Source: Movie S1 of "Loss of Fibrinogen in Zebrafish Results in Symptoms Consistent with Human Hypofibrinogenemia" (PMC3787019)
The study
Fibrinogen is the blood protein, made of three chains, that thrombin cleaves to form a fibrin clot. The authors examine where zebrafish fibrinogen genes are expressed, follow a fluorescently tagged chain in living larvae, and test what knockdown of the genes does.

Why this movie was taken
It follows the tagged chain in a living, anaesthetised fabp10-fgb-egfp larva at 5 days post fertilization, embedded in agarose. The liver-specific fabp10 promoter drives the fibrinogen beta chain fused to EGFP (green). The endothelium of the posterior cardinal vein is injured with a pulsed laser (general protocol: 5th somite distal to the anal pore, two 5 s pulses). Single panel, inverted microscope, 40× objective, CCD camera. Fluorescence only until 00:20 of the movie, then visible light is added, so the background changes abruptly for that reason. Described as real-time; frame interval not given and no clock printed. Whether the laser pulses themselves are included is not stated. Scale bar is 50 pixels; micrometres not given.

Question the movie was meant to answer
How, if at all, does the distribution of tagged fibrinogen in and around the vein change after endothelial injury?

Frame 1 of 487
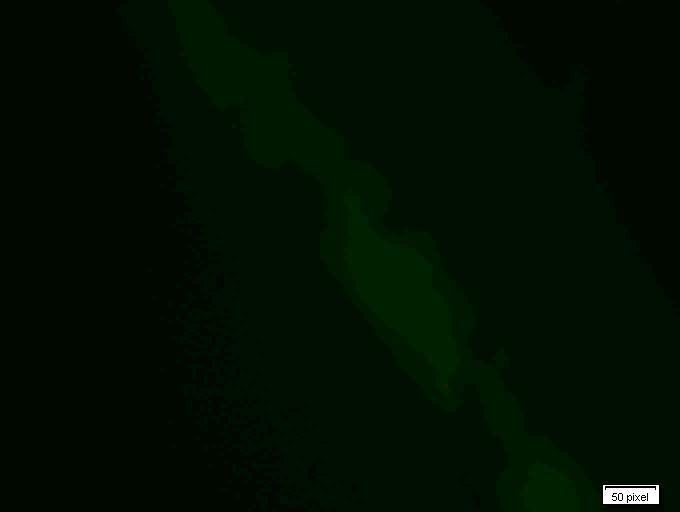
Hepatocytes in this larva make the fibrinogen beta chain fused to EGFP, and those that build it into complete fibrinogen can secrete it into the plasma, so the signal reports a liver-made protein wherever the blood takes it. The posterior cardinal vein carries that blood back from the tail toward the heart, and its endothelium normally keeps plasma away from the tissue factor beneath. In vertebrates generally, breaching that lining starts the coagulation cascade: thrombin clips fibrinogen, and the resulting monomers polymerise into fibrin that traps cells and plugs the hole. The laser injury asks whether tagged fibrinogen, soluble until then, gathers at such a breach.

At this point the tagged protein lies as a faint, diffuse band along the trunk or tail, as expected for soluble fibrinogen filling a vessel. The band is uneven, with a broader, brighter stretch midway and narrower, dimmer links, which probably reflects vessel calibre, depth and overlying pigment cells rather than deposition. A tiny speck at one end of the bright stretch is too weak to call a clot. No compact, intense deposit is visible, so I read this as a baseline or very early state; the frame cannot show whether the laser has already fired.

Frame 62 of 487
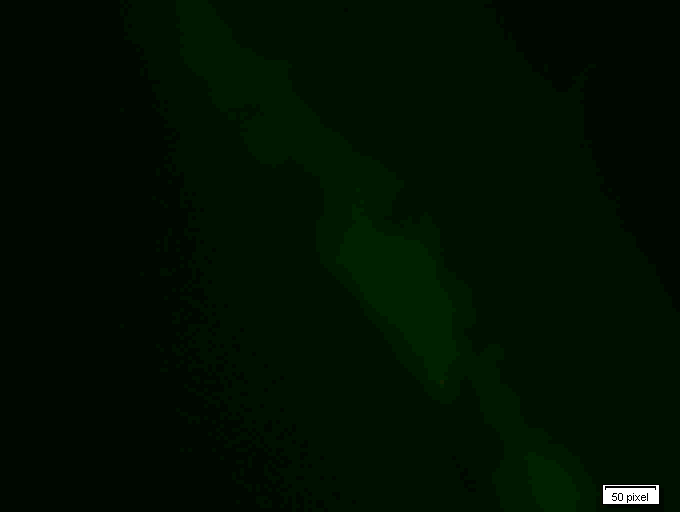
The tagged fibrinogen shows no net gathering over this interval, so nothing yet points to fibrin forming on the vein wall. The diffuse band keeps its outline and its brighter middle stretch. A slight brightening inside that stretch comes and goes and is absent again now, whereas polymerising fibrin anchored at a wound should persist and grow. The fluctuation is within the flicker of so weak a signal.

A steady, smooth signal is what soluble fibrinogen would give even in moving blood, because dissolved protein has no features to reveal flow; these frames therefore cannot say whether the vein is still flowing. The fixed bulges and narrow links fit anatomy better than deposition, though tissue autofluorescence may contribute to them. In other zebrafish larvae, laser-injured veins typically clot within seconds to tens of seconds, so either the injury has not happened or its response is still below detection.

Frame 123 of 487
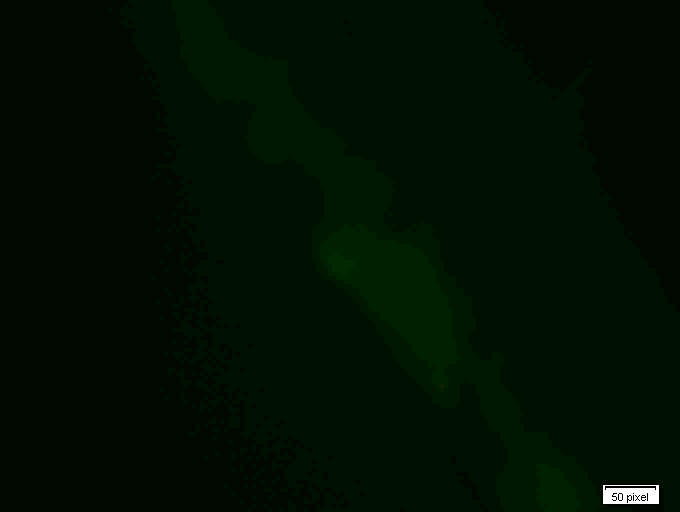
Tagged fibrinogen has begun to gather at one site on the vein's margin, although the amount is still too small to call it fibrin with confidence. Signal there climbs gently but steadily through this interval, starting about 3 to 4 seconds into the movie if the light switch at 00:20 sets the clock, and a distinct focus shows at the edge of the broad middle stretch, at the end opposite the early speck. A faint patch in the middle of that stretch also brightens, but it only flickers and then disappears. Because the two overlap in time, a single clot sliding along the vessel is not the simplest reading.

The patch behaves like the earlier passing fluctuation, a small flicker that leaves nothing behind. The marginal focus differs because it persists, as fibrin held at a damaged wall would, where thrombin converts passing fibrinogen into polymer. If so, it should stay in place and keep brightening as plasma delivers more substrate. Elsewhere the band changes little, so any deposition is local. No laser strike is identifiable, so injury remains unconfirmed.

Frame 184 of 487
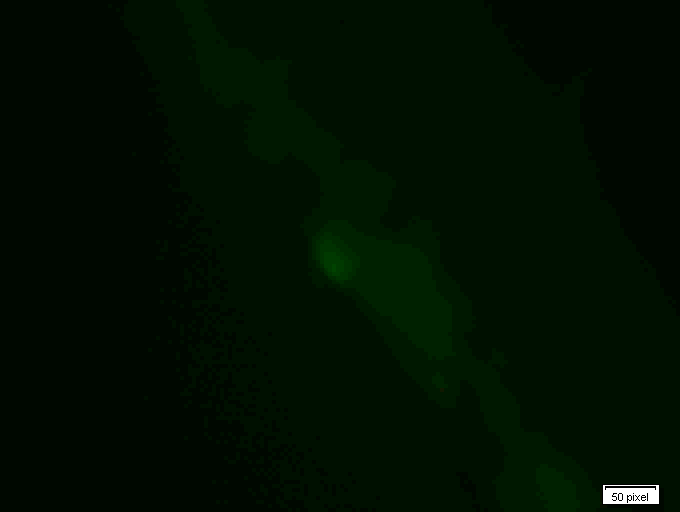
Tagged fibrinogen is now accumulating at one fixed site on the vein's margin, which makes local fibrin deposition the best reading. The focus that was only suspected earlier stays in place, brightens fairly steadily and enlarges into a compact oval, passing the test of persistence and growth that the earlier fluctuations failed. The rest of the band hardly changes, so a general rise in plasma fibrinogen or in illumination cannot explain it.

Probably thrombin generated at damaged endothelium is converting fibrinogen to fibrin there, and the polymer holds the tagged chain while plasma supplies more. The gradual build-up fits continuing capture better than a preformed clot lodging at once. Plasma leaking through a breach should spread into the tissue, yet the signal stays compact, although a confined pocket is possible. Activated thrombocytes can also bind fibrinogen, and fluorescence alone cannot separate that from polymer. The laser strike itself remains unseen, so the link to injury rests on the experimental design.

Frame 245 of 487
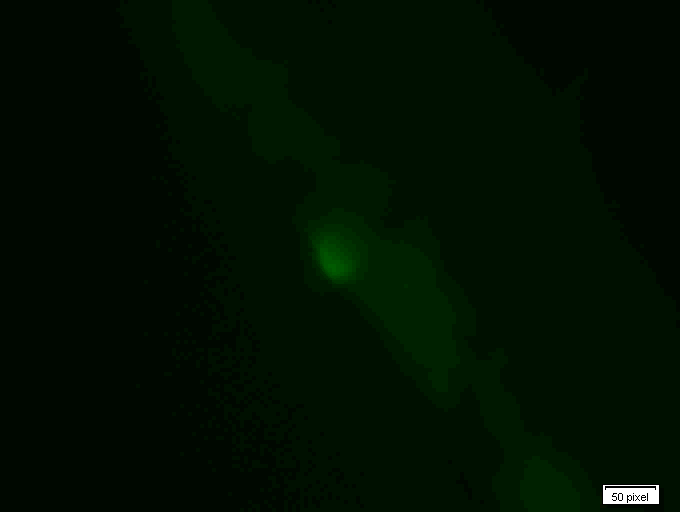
The deposit is still capturing tagged fibrinogen, with no plateau yet; this is the fastest stretch of uptake so far. It stays at the same site on the vein's margin and nearly doubles in peak brightness while its outline widens only modestly, so more protein is probably packing into an existing mass, although growth in depth would look similar. Its brightest part lies along a fairly crisp outer border and fades toward the lumen, as expected if fibrin is anchored at the wall and adds material on its blood-facing side; out-of-focus light may account for some of the soft halo.

The deposit now clearly outshines the neighbouring plasma. That counts only modestly against a leaked pocket, because in widefield imaging a deeper or better-focused pool of plasma would also look brighter; steady growth at a fixed site is the stronger evidence for local deposition. The rest of the band does not visibly dim, so the deposit draws on only a small share of the circulating pool, or flow replenishes it. In vertebrates generally, antithrombin and dilution by flow help confine thrombin near a wound, which could explain why no second deposit appears.

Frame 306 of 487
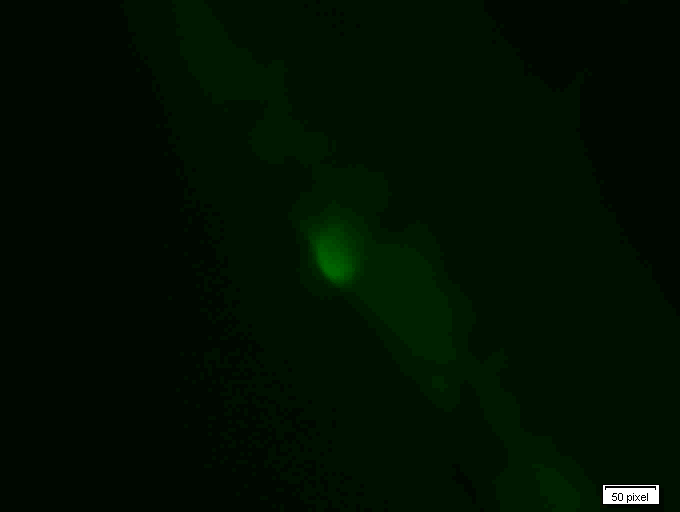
The deposit on the vein's margin is still taking up tagged fibrinogen at a substantial rate, only about a quarter slower than in the preceding seconds. Its total signal grows by more than a third over this interval. The bright core fills out and the mass widens somewhat, while its sharp outer border stays almost fixed. That fits polymer held at the wall and thickening from within or on its blood-facing side. The first slackening could follow if thrombin is being inhibited, the plug is covering the wound, or local flow is falling; the fluorescence cannot separate these.

The mass sheds no visible fragments and shows no loss of signal, so fibrinolysis is not evident yet. The surrounding band looks marginally dimmer at its edges, but bleaching or image compression could do that, so it is weak evidence for plasma depletion. A faint speck near the far end of the middle stretch fluctuates without growing; I would not call it a second clot, and autofluorescence is a plausible source.

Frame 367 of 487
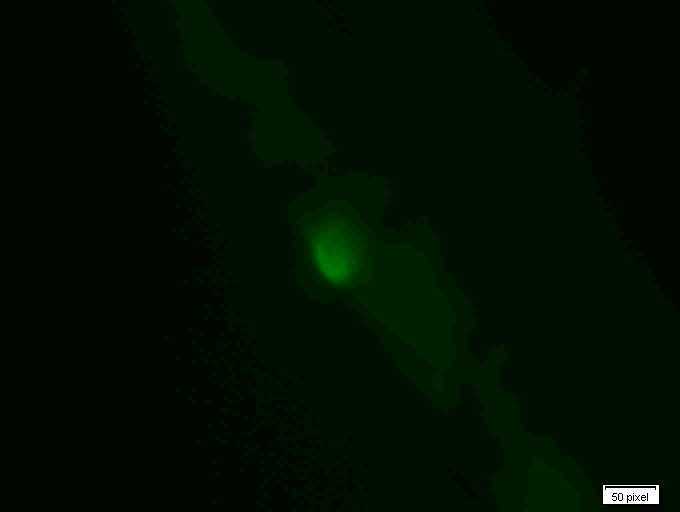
The deposit keeps gaining tagged fibrinogen at nearly the same pace as in the preceding seconds, so its growth has not yet stopped. Its core brightens steadily and its dimmer, soft-edged side fills in a little, while the crisp border stays in place. Fibrin that is held firmly and adds material on its free side would look like this, though brighter out-of-focus light could also widen the soft edge. The continued rise means thrombin, or another way of capturing fibrinogen, is probably still active about 18 seconds into the movie, and that soluble protein still reaches the site.

The slight dimming of the surrounding band suspected earlier does not progress, which further weakens the case for plasma depletion. The deposit neither drifts nor sheds visible pieces. In vertebrates generally, factor XIII cross-links fibrin and makes it resist shear and lysis, but this movie cannot show whether that has happened here.

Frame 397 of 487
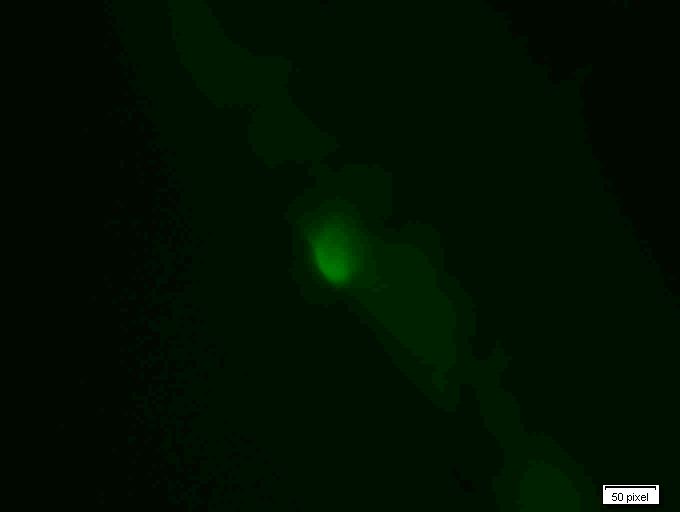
The deposit now slows sharply and approaches a plateau: tagged fibrinogen is still being added, but at only about a quarter of the fastest earlier rate. Its outline no longer widens and the crisp border holds, while the core gains only a few percent. Either little new fibrin is forming, probably because thrombin is now inhibited or cut off from fresh plasma, or continued addition is being partly offset by bleaching or loss.

The mass neither shrinks, drifts nor breaks up, so the bound protein is retained, and lysis is not evident on this timescale. Plasma in the rest of the band keeps its signal, which argues against general exhaustion of fibrinogen as the reason growth slowed, although local supply could still have fallen if flow past the plug is reduced. The faint rise at the end extends into the background beside the vein, so it reflects added light rather than leaking fibrinogen.

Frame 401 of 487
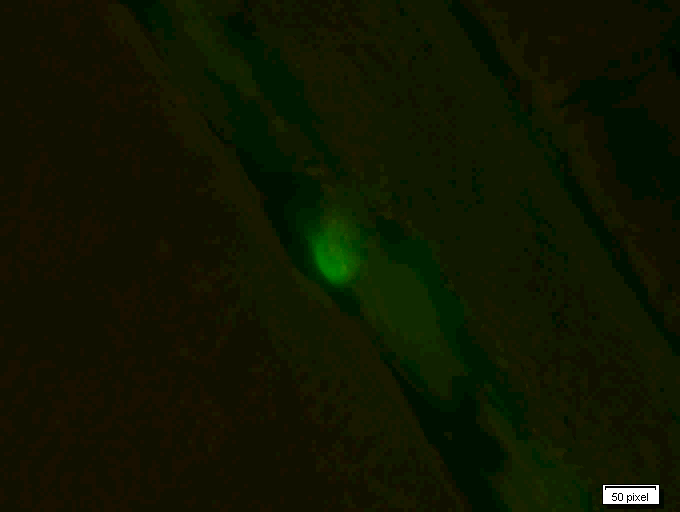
The deposit itself does not detectably change: tagged fibrinogen stays at the same site, with the same compact shape, as visible light comes on over these few frames. Brighter tissue and plasma from here on cannot be read as added fibrinogen, because transmitted light now mixes with the EGFP signal.

What the added light gives is anatomy. The deposit lies within a long corridor bounded by trunk tissue on one side and by a thin edge, probably the body margin, on the other. Its crisp border faces that edge while its soft side faces inward. That supports a mass held at or near the vein's wall, although the endothelium is not resolved, so a position just outside the lumen remains possible. The dim fluorescent band runs along the same corridor, which strengthens its reading as plasma in a vessel.

Faint mottling now appears over the deposit; trapped blood cells could cause it, but so could overlying tissue. No individual blood cells can be followed yet, so flow past the plug, and any occlusion, remain untested.

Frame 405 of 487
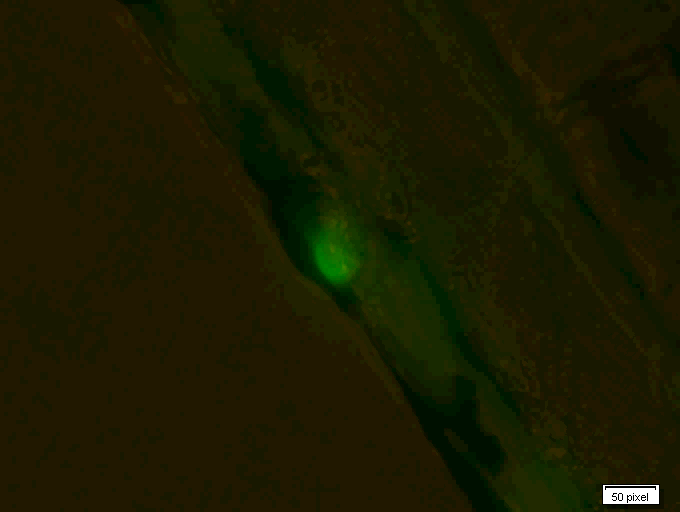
The deposit stays as it was, with tagged fibrinogen retained in the same compact mass, so these few frames show no clear growth, lysis or detachment. The rising brightness around it is transmitted light, not fibrinogen spreading into tissue.

The added light places the plug better. The area beyond the thin margin is smooth and featureless, probably agarose or thin fin fold, while textured trunk tissue lies on the other side. The deposit therefore sits toward the body margin, probably ventral, where the vein runs in the tail; in comparable zebrafish work the laser is aimed at the vein's ventral surface (PMC9744294). Patches beside the deposit and farther along the corridor stay dark as the light rises, as melanophores would, supporting the idea that pigment masks parts of the plasma band. One patch abuts the deposit's crisp border, so pigment could be cutting off that edge and the border is weaker evidence for wall attachment.

Small rounded outlines emerge beside the corridor, but none can yet be tracked as blood cells, so flow and occlusion remain unresolved.

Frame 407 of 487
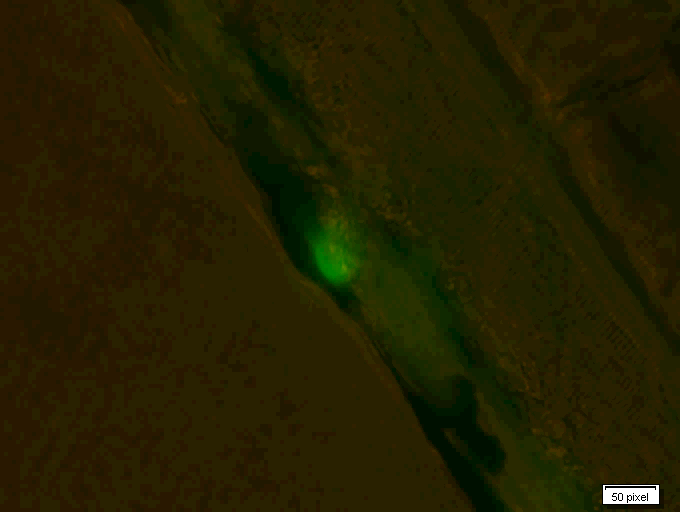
The deposit keeps its tagged fibrinogen at the same wall-side site, with no sign of lysis or detachment. It stands out less only because the transmitted light around it is strengthening; its own signal does not fall, and fine detail in the deposit, body margin and trunk becomes clearer rather than softer.

The mottling is now easier to see over the lumen-facing part of the deposit, and small grains continue past one end along the corridor. The grains near the deposit stay roughly in place, as cells held in or against fibrin would. Thrombocytes and erythrocytes are commonly trapped in venous clots, but stationary tissue above or below the vein would look similar, so a mixed plug of cells and fibrin is only a possibility.

Faint lengthwise streaks appear briefly in the plasma band beyond the deposit, then fade. Moving blood cells could blur this way, but with the light changing at the same time so brief a change does not establish flow, and occlusion remains untested.

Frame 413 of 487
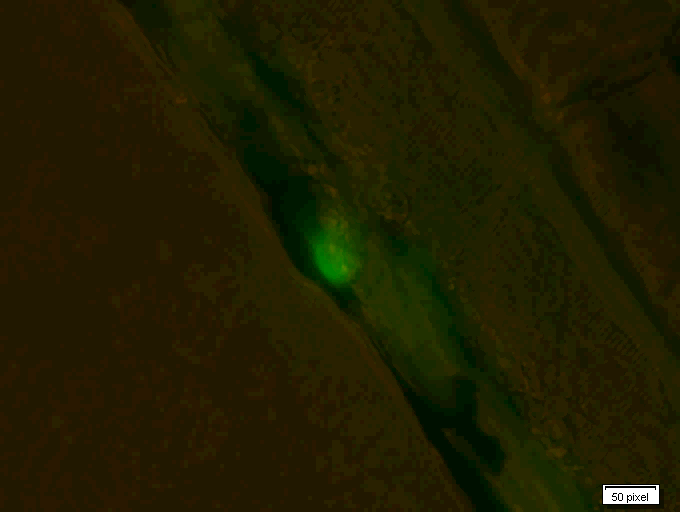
The deposit keeps its tagged fibrinogen in place, while the corridor beside it now gives the first modest hint that blood is still moving. Lengthwise streaks return in the plasma band beyond the plug, lying close to its wall-side edge, and their pattern differs from frame to frame while the melanophore-like patches and body margin stay put. Blood cells blurred by travel along the vessel would do this, so the earlier streaks look less like a one-off. Their direction cannot be followed, however, and compression or a vessel overlapping in depth could contribute. If they are in the vein, its lumen is not completely static, but flow past the plug itself is still unproven.

By contrast, the small grains over the deposit hold nearly the same positions, consistent with cells trapped in fibrin or with fixed tissue above or below it. The plug shows no growth, shedding or lysis; the slight dimming of the surroundings at the end is a drop in transmitted light, not loss of fibrinogen.

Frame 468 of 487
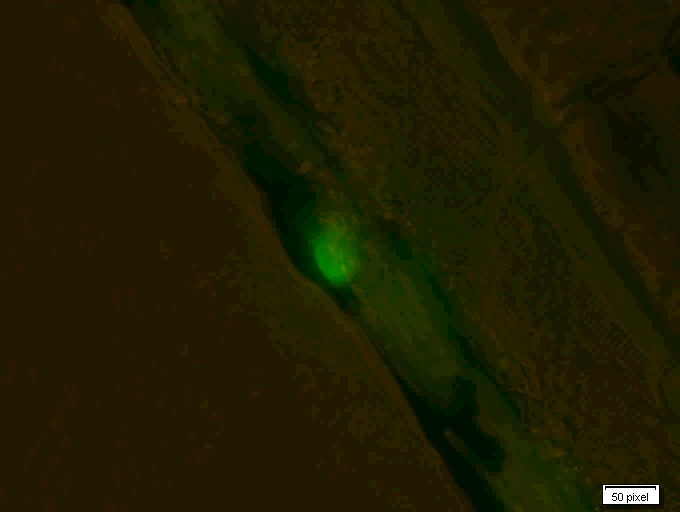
The deposit holds its tagged fibrinogen while blood probably keeps moving in the corridor beside it, so it looks more like a wall-side plug than one that has stopped all flow. Fine lengthwise streaks recur in the plasma band beyond the deposit and change from frame to frame more than muscle or the area outside the body. The corridor changes in the same way before the plug, beyond it, and along its trunk-facing side, which suggests that blood cells still pass it. Their direction remains unresolved, and a vessel at another depth, such as the neighbouring aorta, could contribute.

Grains over the lumen-facing part persist with only small changes, as trapped cells or overlying tissue would. Just beyond them a single granule stands out more at the end, but no path shows it arriving.

With the transmitted light nearly steady, the deposit's signal still rises by a few percent while plasma and muscle do not, so slow uptake probably continues. If the light switch at 00:20 sets the clock, the deposit went from its first steady rise to near its plateau in roughly 15 seconds. The few seconds since then show early retention and say little about later lysis.

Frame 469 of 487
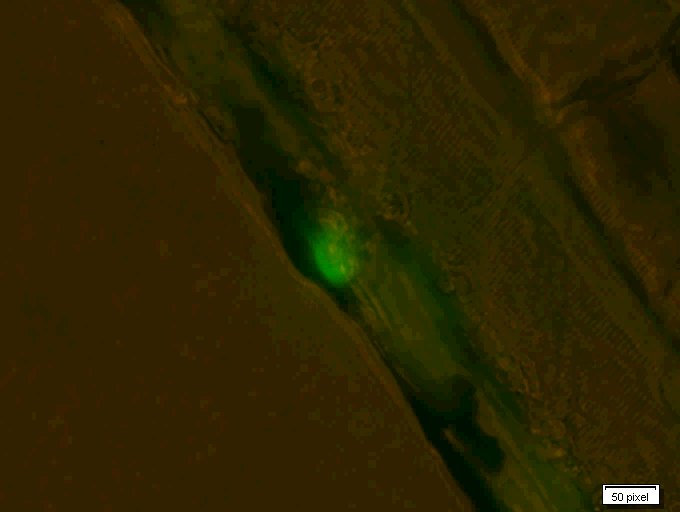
The deposit is unchanged between these adjacent frames: tagged fibrinogen stays in the same compact mass against the wall side, with no sign of growth, shedding or lysis. Fine detail sharpens across the whole field at once, including the body margin and trunk tissue, so this is a brighter, refreshed image with more transmitted light, not a response of the plug.

The clearer view shows small rounded outlines over one end and the lumen-facing side of the deposit, in the places where grains were seen before. Blood cells caught in fibrin would fit, but tissue above or below the vein still could too. Parallel streaks now run from close to the plug's other end along the wall-side edge of the plasma band, as blurred passing cells might, although the vessel wall or fixed fibres would also make lines there. Because the whole image changes in this single step, it cannot by itself separate new streaks from fixed detail being revealed; the case for flow rests on the streaks that kept changing while the light was steady.

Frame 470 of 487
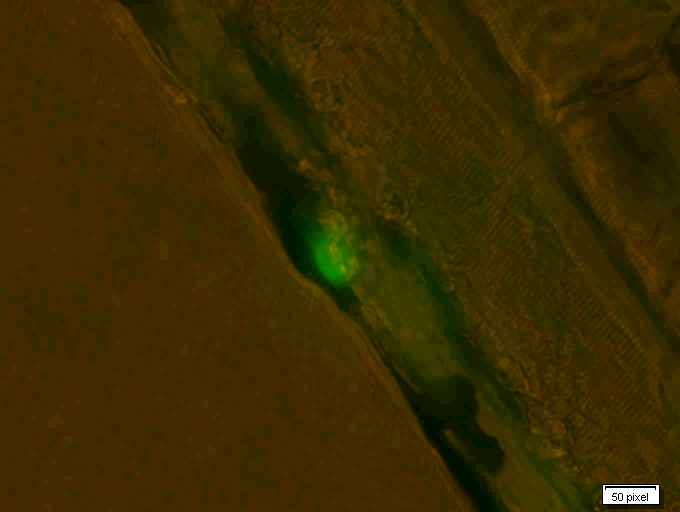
The plug holds its tagged fibrinogen while material in the lumen beside it probably shifts, which favours moving blood over fixed fibres. The long parallel streaks running from the plug's end along the plasma band are largely gone one frame later, leaving a shorter, lens-shaped outline near the wall side that was already present beside them. Fixed detail, including the cross-striations of the trunk muscle, meanwhile becomes clearer as the transmitted light rises, so simple loss of sharpness does not explain their disappearance. This adds to the evidence for flow, though image compression could still alter such faint lines, and direction cannot be read from two frames.

The curved outlines and granules over the plug's end and lumen-facing side stay in place and stand out better. Blood cells trapped in fibrin would behave this way, but so would overlying tissue. The deposit shows no growth, shedding or lysis.

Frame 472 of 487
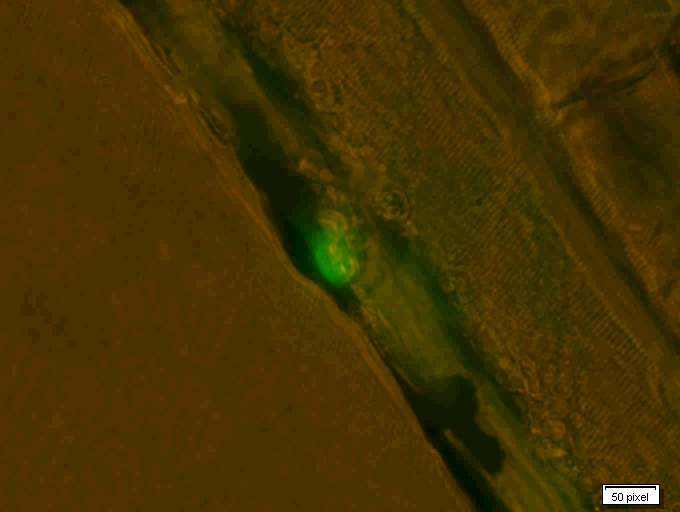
The plug keeps its tagged fibrinogen while blood probably continues to move in the lumen beyond it. The middle of the plasma band is almost featureless at first, then regains faint lengthwise streaks by the last frame, some lying farther from the wall side. Fast cells crossing the vein during one exposure would leave such changing traces. The transmitted light strengthens over the same frames, but the band changes about twice as much per frame as the trunk muscle under the same light, so revealed fixed detail is not the main explanation. The strip along the plug's trunk-facing side changes to the same degree, as it would if blood still passed there, though overlap with a vessel at another depth remains possible and no direction can be read.

The lens-shaped outline close to the plug's end stays put through all three frames, so it is probably vessel wall, a stuck cell or neighbouring tissue rather than a cell in transit. The curved outlines at the plug's end hold position, as trapped cells or overlying tissue would. The deposit shows no growth, shedding or lysis.

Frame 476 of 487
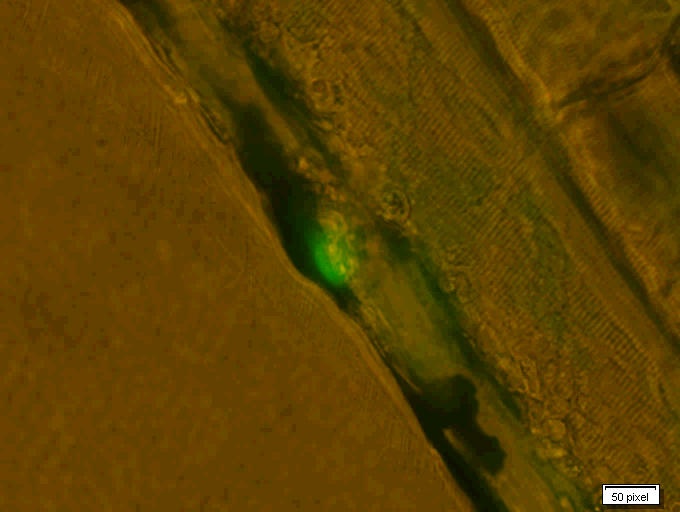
The plug holds its tagged fibrinogen while blood probably keeps moving through the lumen beside and beyond it. Lengthwise streaks spread across the middle of the plasma band, then give way to a single darker line nearer the trunk side, and the band is almost smooth by the end. Just past the plug's far end a bright rounded body appears in one frame and is gone in the next, as a passing blood cell would be. Meanwhile the muscle striations, pigment patches and body margin stay in place. The lumen and the strip along the plug's trunk-facing side change two to three times as much per frame as muscle, so fixed structure merely being revealed is an unlikely explanation. This suggests that blood still gets past the plug, unless a vessel at another depth overlaps it; no direction can be read.

The lens-shaped outline near the plug returns at the same site after softening, as vessel wall or a stuck cell would. The curved outlines over the plug also keep their arrangement, consistent with trapped cells or overlying tissue. The plug looks less dominant only because its surroundings are brighter; it shows no lysis or shedding.

